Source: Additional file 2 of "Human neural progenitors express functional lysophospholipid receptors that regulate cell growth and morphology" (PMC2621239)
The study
The authors use hES-NEP cells, a stable adherent neuroepithelial line derived from the human embryonic stem cell line WA09, and test how the lipid mediators lysophosphatidic acid (LPA) and sphingosine-1-phosphate (S1P) act on signalling, growth and morphology.

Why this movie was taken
It is the S1P half of a pair of live recordings; the companion uses LPA. Cells on a slide incubator (37°C, 5% CO2) were incubated with 100 nM S1P for 18 hours and filmed continuously. The S1P was not washed out. Single panel, greyscale, no fluorescent marker described. Images were captured every 2 min and condensed into a time-lapse of about 2 min. No clock or scale bar is visible in the two frames supplied; the magnification is not stated for this recording. It is not stated whether the first frame precedes or follows S1P addition, or whether every captured image is included.

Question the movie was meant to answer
Does S1P affect the shape or arrangement of these cells, and if so, how and over what time course?

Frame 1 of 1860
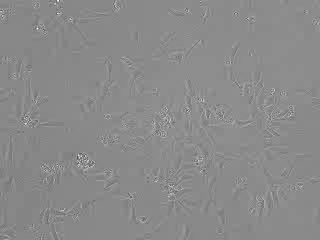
These human neuroepithelial progenitors are dividing, adherent cells. Progenitors of this kind hold their shape by balancing actin- and microtubule-based extension of processes against actomyosin contraction, while integrins grip the substrate and cadherins hold neighbours together. S1P could shift that balance. In other cells its G-protein-coupled receptors (S1P1–5) signal through Gi to Rac, ERK and PI3K, favouring spreading, migration and growth, and through G12/13 to RhoA and ROCK, which drives myosin contraction and makes neural cells retract their processes and round up. Which arm dominates depends on the receptors present, so 100 nM S1P could spread, retract or regroup these cells. Because it is not washed out, any recovery would probably reflect receptor desensitisation or S1P breakdown.

At this moment the cells that can be made out are mostly extended. Many are spindle-shaped with long thin processes, some bridging to neighbours, and one cluster in the lower centre sends processes out in a radiating fan, so those cells are well attached and not globally contracted. Others sit in small, highly refractile clumps, probably rounded, piled, dividing or dying cells. Heavy compression blanks out low-contrast areas, so thin flat cells may be missing and the density of the culture cannot be judged yet. Whether S1P is already present is unknown, so this is a starting reference and not a proven untreated baseline.

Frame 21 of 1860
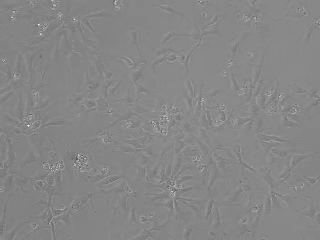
The progenitors keep their extended, adherent form, with no sign of a culture-wide contraction. If the 18 hours are spread evenly over the movie, this interval covers roughly 12 minutes. Spindle cells still span the gaps between neighbours, and the radiating groups in the lower centre and upper left keep their long processes, so adhesion and protrusion still balance or exceed myosin pull. In other neural cells, Rho/ROCK-driven rounding can begin within minutes. Its absence here could mean that S1P has not yet been added, that the response is slower, or that Rho coupling is weak.

Many flat cells now fill what looked like gaps, but they were there all along, hidden by compression in the first frame, so their appearance is not S1P-induced spreading. The large refractile clumps stay put, while some small round bodies shift between neighbouring positions, probably loosely attached cells or debris.

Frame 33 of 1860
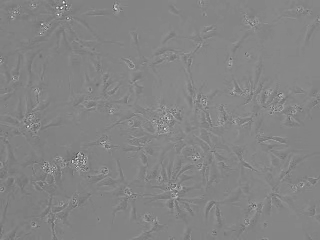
The progenitors are remodelling locally, extending in some places and drawing together in others, while the culture as a whole stays spread. Early in this interval, a process below the upper-central group comes to link it with the cell beneath. Later, a thin process appears beside the broad spindle cell left of the radiating fan, as that cell's body becomes less refractile and flatter. Actin-driven protrusion is the probable engine, with new contacts perhaps held by cadherins.

Meanwhile, the separate round bodies near the upper right gather into one compact group fringed by short processes, and the clump left of centre becomes more elongated. Adhesion plus actomyosin tension could draw such cells together. This may be an early, uneven S1P response through Rho/ROCK, but ordinary progenitor motility explains it equally well, because the large clumps stay put and the fan keeps its long processes.

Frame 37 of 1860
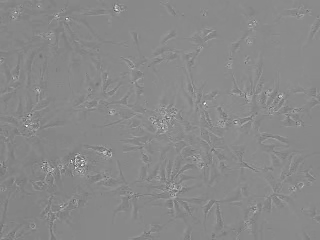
The progenitors are changing shape cell by cell, some flattening while others draw in, with no coordinated contraction. Left of centre, the refractile cell group that had processes on both sides now forms a wedge with one tapered tail and a blunt, bright end. Losing one process while keeping the other probably reflects local actomyosin retraction and polarisation. Just below it, the rounded, refractile cell body gives way to flatter cells, and the cell left of the radiating fan also flattens while keeping its thin link to the fan. Renewed adhesion and Rac-driven spreading could explain this, although a loose round cell may simply have moved away.

The upper-right group is now small, separate round bodies again, so my reading of it as cells drawn together by tension was too strong. Evenly spaced, this interval is only about two minutes, and compression may release accumulated changes at once, so their speed is uncertain. Opposite changes in neighbouring cells fit ordinary motility and do not yet identify an S1P effect.

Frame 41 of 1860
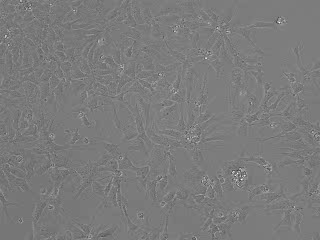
The progenitors have not suddenly multiplied or spread: the field of view has moved by about half its width, bringing a denser neighbouring part of the culture into sight. The same large refractile clump, the wedge-shaped group beside it and the radiating group near the top all reappear to the right, displaced together by the same distance and with their arrangement kept. Migrating cells could not move in such lockstep within minutes. The wedge keeps its tapered tail and blunt end, and the radiating group keeps its long processes, so adhesion and cytoskeletal tension look unchanged.

The newly visible progenitors form a nearly continuous sheet of flat, interlocking cells, with gaps bridged by long spindles. Cell-cell contacts, probably cadherin-based, may share tension there, so these cells could respond differently to S1P. The culture is therefore uneven, with looser and denser regions side by side. The move might accompany S1P addition or just reframing; nothing here shows which, so this view must serve as a new reference, although the half carried over from the earlier view can still be followed.

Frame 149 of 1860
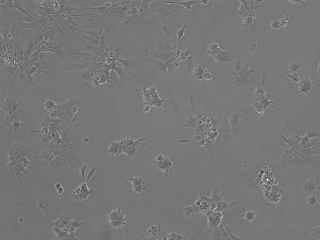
The progenitors now contract across the whole culture, pulling the flat, interlocking sheet apart into separate compact clusters. Spindles shorten, bridges between neighbours are lost and bare substrate opens early, within about 20 minutes if timing is even; over the following 40 minutes or so the clusters mainly tighten. The dense upper-left sheet holds out longest, then draws into radiating groups, perhaps because its many contacts share the tension. The large refractile clump stays near its place while neighbouring cells gather beneath it, so this is not another reframing.

Contraction probably comes from S1P receptors acting through G12/13, RhoA and ROCK to raise myosin activity. Cadherins would then keep retracting cells together as clusters, while the short spikes at their edges suggest remaining substrate adhesions. This speed and breadth weaken my earlier suggestions of weak Rho coupling or ordinary motility, and fit S1P addition near the field shift. Without a vehicle control, handling or cooling stress remains possible.

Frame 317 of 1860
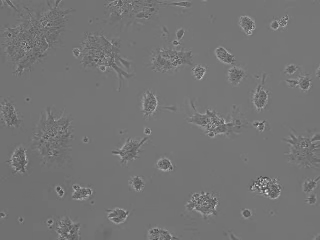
The progenitors are now consolidating, with neighbouring groups fusing and the resulting clusters becoming rounder, over about 100 minutes if timing is even. The adjacent left-hand groups merge early into one broad aggregate. The patches of the upper-left sheet condense into another, and the two lobes of the central cluster join more gradually. The lower cluster steadily withdraws its irregular extensions and becomes compact, while well-separated clusters stay apart. Cadherin adhesion plus cortical actomyosin tension probably drives this, since together they minimise free edge where groups touch.

Contraction remains incomplete and uneven. The largest aggregates keep a spiky, still-anchored rim, and the wedge-shaped group late on bears processes on both sides. A small group of rounded cells separates from the tapered cluster right of centre, so cohesion sometimes fails.

The culture has not re-spread, so any receptor desensitisation or S1P breakdown has not yet restored the original form. Sustained Rho/ROCK signalling fits, but stable cell-cell adhesion could also hold clusters together after signalling fades.

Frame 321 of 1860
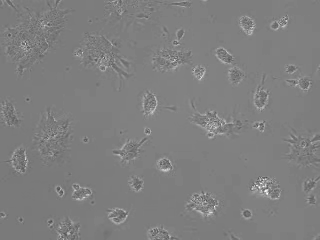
The progenitor clusters hold their shape and arrangement over this interval, which covers only about two minutes, or roughly one captured image, if timing is even. The broad central cluster keeps its spread flank and the spindle at its edge, the wedge-shaped group keeps processes on both sides, and the large left-hand aggregates keep their spiky rims. No neighbouring groups fuse and none re-spread. The slightly brighter edges and cluster interiors are within what compression or focus can produce, so they are not evidence of further rounding.

This stillness suggests that actomyosin tension, cell-cell cohesion and the remaining substrate anchorage are close to balance on a scale of minutes, in contrast to the faster early collapse. Consolidation may be continuing too slowly to register here. The pause cannot show whether S1P receptors are still signalling or whether adhesion alone now maintains the clusters.

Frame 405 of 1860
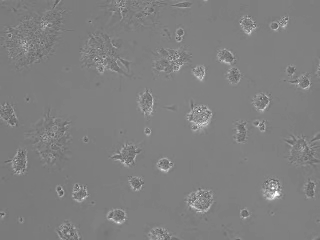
The progenitor clusters are still contracting, over roughly 50 minutes if timing is even, so the balance I inferred from the last interval was at most a brief pause. The broad central cluster pulls away from its thin, spread flank: the bridge narrows and parts, then the main body quickly rounds up while the detached cells gather into a small separate group. Cortical actomyosin tension probably exceeded the strength of cell-cell contacts there, while substrate adhesion held the flank back.

The tapered cluster to its right first reorients its long process, then withdraws it and rounds; the wedge-shaped group retracts its longer process late on. The lower cluster smooths its rim, the refractile clump compacts, and two small groups at the right edge merge. The largest left-hand aggregates stay spread and spiky, probably because wider substrate anchorage resists tension.

Continued retraction without re-spreading fits sustained Rho/ROCK activity better than adhesion passively holding clusters together, but does not prove S1P receptors are still signalling.

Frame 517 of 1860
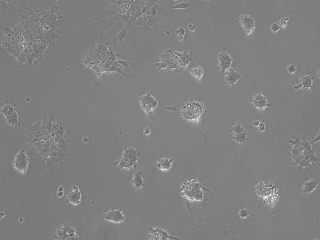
The progenitors are still mostly contracted and regrouping, but a few thin processes begin to extend over roughly 65 minutes, if timing is even. Early on, a small rounded cell leaves the lower edge of the rounded central cluster and, within about ten minutes, drifts across bare substrate to the lower cluster, where it can no longer be told apart. It behaves like a loosely attached cell, perhaps captured by that cluster. A thin spindle is already faintly present below the central cluster before this cell leaves, and then lengthens, so it is a separate cell or process. The lower cluster also puts out a process beneath it and later another from its side. Rac-driven actin protrusion could locally be overcoming Rho/ROCK tension.

Contraction continues elsewhere: the group left of centre loses its long side process midway. Two pairs of clusters meet late, one at upper right and one left of the lower centre, the latter touching only through fine tips. The refractile clump broadens, then becomes two-lobed, suggesting internal rearrangement rather than simple tightening.

This local extension could be an early sign of receptor desensitisation or S1P breakdown, but ordinary motility remains possible, and the culture as a whole has not recovered.

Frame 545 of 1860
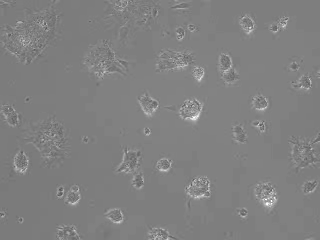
The progenitor clusters are exchanging one protrusion for another, with no net recovery, over roughly 16 minutes if timing is even. The lower cluster gradually withdraws the side process it had just extended as its body shifts up and toward that side. Its lower process stays behind, now apparently separated from the body, so it may be an anchored trailing process or a separate spindle cell. Actomyosin tension probably still outpulls new Rac-driven protrusions unless their substrate adhesions mature.

Meanwhile, the irregular group left of the lower centre draws out pointed corners, the group left of the rounded central cluster becomes more angular, and the oval group near the bottom tapers to one side. These shapes suggest traction at a few adhesion sites.

The thin spindle below the central cluster lasts most of the interval, then vanishes as compression erases faint detail, so retraction is uncertain. Reversal of the side process weakens my suggestion of early recovery from S1P; most clusters remain compact.

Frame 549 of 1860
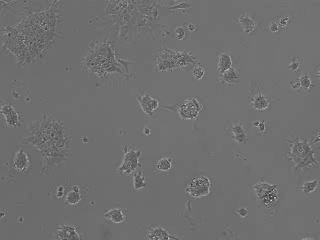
The progenitor clusters keep their shape and arrangement over these roughly two minutes, if timing is even; no groups fuse, split or re-spread. Focus or exposure has probably shifted, and compression has released fine detail, so the refractile clump's dimmer lower end and the softer bright rims are not evidence that cells flattened.

The sharper detail does show that even compact clusters are not smooth, free spheres. Fine spikes fringe many of them, including the rounded group right of centre. A faint thread lies below the rounded central cluster where the spindle seemed to vanish, but it is much shorter than the spindle was, so compression hid the remnant while the spindle itself probably shortened. Faint strands also continue below the lower cluster's detached process. These are probably filopodia or retraction fibres, left anchored as actomyosin pulled cell bodies inward. Such residual adhesions could resist further rounding and later guide re-spreading, but their sudden visibility is not new outgrowth and says nothing about whether S1P signalling is fading.

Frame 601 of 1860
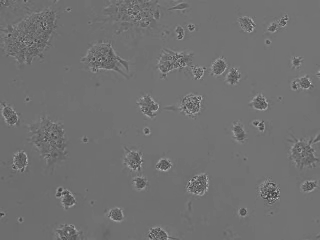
The progenitor clusters are rounding and losing their weakest contacts over roughly 30 minutes, if timing is even, while one new contact forms. Left of the lower centre, a small cluster that had touched the angular group only through fine tips draws clear around mid-interval; the larger group then rounds up, while the smaller one stays slightly oval, both still fringed with spikes. The touching upper-right pair also separates around midway, so neither meeting matured into fusion. Cortical actomyosin tension, helped by traction on the substrate, probably exceeded the limited cadherin adhesion at these narrow junctions. Conversely, two small lower-left groups draw together and touch.

The oval group near the bottom withdraws its taper, and the refractile clump goes from two-lobed to nearly round. The rounded central cluster loses its short lower thread late but keeps the spindle beside it. The largest left-hand aggregates remain spread, consistent with broader anchorage.

Continued rounding without culture-wide re-spreading argues against recovery yet. Sustained Rho/ROCK signalling remains plausible, though it is not measured here.

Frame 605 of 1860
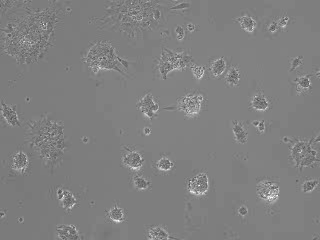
The progenitor clusters largely hold their arrangement over these roughly two minutes, if timing is even, with no culture-wide spreading or new collapse. A refresh of compressed detail and a brightness or focus change make clusters look broader and the refractile clump brighter, so neither is evidence of flattening.

Some small groups do differ in shape: the one at the left edge is more angular, the spiky one near the upper right is elongated, and the touching pair below it now looks like one irregular unit. Local traction and cell-cell adhesion could produce these shapes, but they may have built up earlier, hidden by compression. The small cluster that drew clear of its larger neighbour left of the lower centre remains apart and slightly oval.

The recently separated upper-right pair also stays apart, while the two lower-left groups remain joined. Fine spikes again fringe compact and broad clusters, probably filopodia or retraction fibres, so substrate adhesion persists alongside contraction. This says nothing new about whether S1P signalling is fading.

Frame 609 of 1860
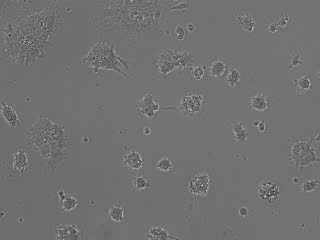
The progenitor clusters hold their arrangement over these roughly two minutes, if timing is even: none fuse, split or re-spread. The refractile clump turns from bright to dark and granular while its outline barely changes, and bright rims fade across the culture, so this is a focus shift and not cells flattening or dying.

The clearer plane shows fine spikes around nearly every cluster, large or small, and the spindle still reaches from the rounded central cluster toward its left-hand neighbour. Contracted cells therefore probably keep a widespread set of substrate attachments, through retraction fibres or filopodia, even as actomyosin tension holds their bodies compact.

The irregular unit near the right edge now looks like a single compact, spiked cluster without its side extension, and the small spiky group above it is more star-shaped. Local retraction could explain both, but the focus change may have altered their apparent outlines. The culture remains contracted, with no sign of recovery from S1P.

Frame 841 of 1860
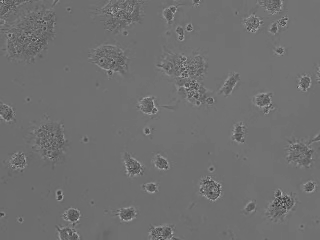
The progenitor clusters are now merging through migration and adhesion as well as contraction, over roughly 135 minutes if timing is even. In the upper centre, a small group and its round neighbour first join into an oval, which rounds up and then fuses with the broad spiky cluster. The rounded central cluster meanwhile moves up, flattens at its edge and touches this aggregate late. Its spindle stays behind, so that was probably a separate cell or anchored process. Near the top, cells crawl out of the broad aggregate about midway, meet a lone spindle and gather with it into a small compact group. Cadherin contacts probably hold such meetings, while Rac-driven protrusion and substrate traction bring cells together.

Contraction persists: the broad upper-left cluster withdraws its long processes by mid-interval and becomes a smooth oval. At lower left, a small pair detaches from its cluster, so cohesion still fails locally.

The refractile clump shifts, then late spreads a spiky skirt, and the bottom cluster's taper appears and retracts. Local spreading could reflect waning Rho/ROCK tension, but the culture has not recovered.

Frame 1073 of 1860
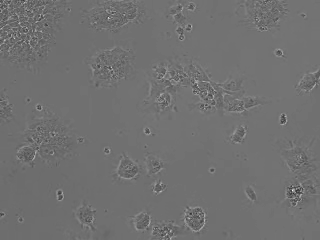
The progenitors are now re-spreading and reconnecting, the first convincing partial recovery, over roughly 135 minutes if timing is even. Large groups lead: by mid-interval the upper-left corner aggregate flattens into a sheet with visible cell borders. The upper-central aggregate first fuses its two lobes, then opens into an arch. Its rounded left neighbour flattens and joins it, followed late by the spindle and the elongating group on its right.

At the right edge, the spiky cluster flattens mostly late. The refractile clump gains a neighbour and a thin surrounding skirt but keeps a bright, piled core. Rac-driven protrusion and new substrate adhesions probably now outpull Rho/ROCK tension as S1P receptors desensitise or the lipid is broken down, although matrix secreted by the cells could also help.

Recovery is uneven: the lower rounded cluster migrates yet stays compact, and many small groups remain contracted. Larger groups may spread sooner because they kept broader anchorage. The earlier local extensions may therefore have marked the start of recovery.

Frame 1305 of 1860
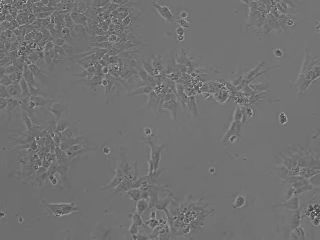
The progenitors are now recovering across most of the culture, with even compact groups flattening, sending out processes and reconnecting, over roughly 135 minutes if timing is even. The upper-left sheet advances steadily and late joins the two aggregates beside it. The lower-left aggregate absorbs its rounded neighbour by mid-interval, then cells bridge it to the sheet. The lower-central groups elongate and link into one network mainly in the last third, while the rounded bottom cluster opens into a radiating skirt. This order supports larger groups spreading first, and shows that most compact cells were viable and reversibly contracted.

Tension still competes: the upper-central arch splits early, then rejoins, and the lone cell at lower right lengthens into a spindle before rounding again, by retraction or perhaps entry into mitosis. Because S1P was not washed out, receptor desensitisation or S1P breakdown probably lowers Rho/ROCK tension, letting Rac-driven protrusion and cadherin contacts rebuild the sheet. The refractile clump and small round bodies do not spread, and may be dying or poorly attached.

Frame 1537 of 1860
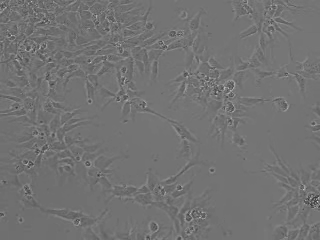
The progenitors are rebuilding a connected network, so recovery now involves re-forming tissue as well as flattening, over roughly 135 minutes if timing is even. The upper-left sheet advances across bare substrate and, by about mid-interval, meets cells extending from the upper-central aggregate. That aggregate first loses its right-hand portion, which joins cells at the right edge and late returns to the aggregate, stretching a strand between the two; the strand snaps just before the end, leaving a rounded cell on a thin tether. A strand below the aggregate comes to anchor on the sheet and stretches into a long bridge, whose far end touches the aggregate's right flank and then lets go, so tension still breaks weak links. The lower-left aggregate reaches the lower-central network only near the end.

Rac-driven protrusion and cadherin contacts probably now outcompete residual Rho/ROCK tension, fitting S1P receptor desensitisation or S1P breakdown. The lone rounded cell at lower right flattens again and meets a long process reaching out from the lower-right group, joining it by mid-interval as a single cell, so its rounding was reversible and mitosis is less likely. The refractile clump stays piled while flat cells spread around it.

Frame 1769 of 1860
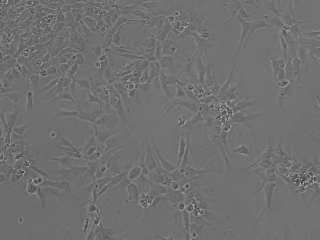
The progenitors keep their spread form but keep rearranging their network over roughly 135 minutes, if timing is even, so recovery now looks like ordinary dynamic motility more than further spreading. The long bridge from the upper-left sheet first joins the lower-central network, then also touches the upper-central aggregate. It shifts its attachment between them and is lost in the last third, leaving spindles that reach up from the lower network. A strand from that aggregate likewise links firmly with the lower-right group after mid-interval, then breaks about two-thirds through; its cells are drawn toward that group and a lone cell is left between them. At lower left, a long link also snaps early.

Contraction thus still tests each contact, and thin strands fail while the broad join between sheet and upper-central aggregate strengthens, probably because many cadherin contacts share the load there. At left, cells bridge a gap in a branching junction, yet bare substrate widens beside it.

The rounded cell right of the aggregate loses its tether early, flattens beside a small refractile clump and joins the upper-right group only late, so cells freed by a broken strand can re-attach elsewhere. No fresh collapse occurs, consistent with waned S1P signalling.

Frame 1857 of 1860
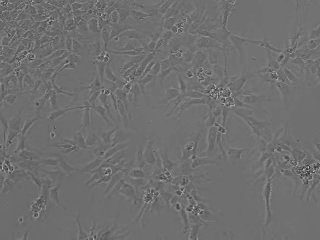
The progenitors keep exchanging links within a spread network, with no renewed collapse over roughly 50 minutes, if timing is even. From the upper-central aggregate, cells steadily extend toward the lower-right group, touch it by about two-thirds through and hold a slender bridge, remaking the link that broke earlier. Rac-driven protrusion and cadherin contacts could explain this. The lone cell beside it reaches a thin tail toward the same group midway, then withdraws it.

Upper-right cells meet their neighbours toward the right edge and draw into a taut strand by about two-thirds through, while the process that tied them to the upper-central aggregate thins to a thread. Late, the strand's left end spreads as a flat cell edge well above the aggregate, so actomyosin tension and adhesion work together as load shifts from one link to another. Contraction still breaks weak links: the column at lower left parts from the network early and retreats downward, while the spindle below the lower-right group narrows.

Refractile clumps stay piled. Near the end of recording, the early contraction therefore appears largely reversible despite S1P not being washed out, fitting receptor desensitisation or S1P breakdown, although neither is measured and no vehicle control is shown.

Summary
These neuroepithelial progenitors balance actin-driven spreading and adhesion against actomyosin contraction, while cell-cell contacts decide whether they move as individuals or groups. Times assume 18 hours spread evenly over the frames. For the first 25 minutes the cells stayed flat, spindle-shaped and linked; then the field moved by half its width to a denser area. Within about 20 minutes of that move, the sheet pulled apart, and by about 1.5 hours (frame 149) compact clusters stood on bare substrate. From 1.5 to 8 hours clusters rounded and fused or touched and parted, while fine spikes marked remaining substrate attachments; the area with visible cell texture was smallest, about 28% of the field, near 6.5 hours. Re-spreading became convincing between about 8 and 10.5 hours, led by large aggregates, and included most compact groups by about 12.5 hours, with textured area levelling off above half the field by about 15 hours. From 12.5 to 18 hours cells rebuilt a network whose links kept forming and breaking. S1P receptors acting through G12/13, RhoA and ROCK probably drove contraction, with receptor desensitisation or S1P breakdown allowing recovery; none of these was measured here. In other reports on this progenitor line, LPA and S1P cause reversible rounding and ROCK-dependent, Gi-independent process retraction, and the cells express S1P2 (PMC4357610).

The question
Partly. The movie clearly shows a large, reversible change in shape and arrangement: flat, connected cells (frames 1–41) retract into clusters (frame 149), stay compact for hours (frames 317–841), then re-spread (frames 1073–1305) and reconnect (frames 1537–1857). The time course is tens of minutes to collapse, several hours contracted, and recovery after roughly 8 hours. Groups carried over from the first view were still extended just after the shift and then contracted, so the collapse is not a reframing effect. The companion LPA recording shows the same sequence without a field shift: collapse over tens of minutes after an early brightness step, hours as clusters, and re-spreading mostly after about 12 hours. That fits a response shared by both lipids, but it does not prove that S1P is the cause. The moment of addition is unknown and no vehicle control is shown, so handling or cooling stress common to both recordings remains possible.

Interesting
1. Recovery occurs without washout. Cells may desensitise their receptors or degrade S1P; matrix secretion could also help. I am confident of the recovery, not of the cause. Adding fresh S1P at 12 hours, measuring S1P in the medium and following active RhoA would separate these.

2. Large aggregates spread first, while many small groups stay compact longer. Broader anchorage or shared tension may favour spreading. I am moderately confident, since few groups were followed and some were out of frame. Micropatterned colonies of set sizes, with traction force and focal adhesion imaging, would test it.

3. Contracted cells mostly stay together, and clusters meet and fuse by migration, so progenitors end up beside new neighbours; some brief contacts part again without fusing. Cohesion probably needs cadherins and could alter lineage mixing or niche signals. I am confident of the fusion, but the mechanism is a guess. Mixing differently labelled cells, with or without N-cadherin blockade, and later staining for SOX2 and neuronal markers would test both.

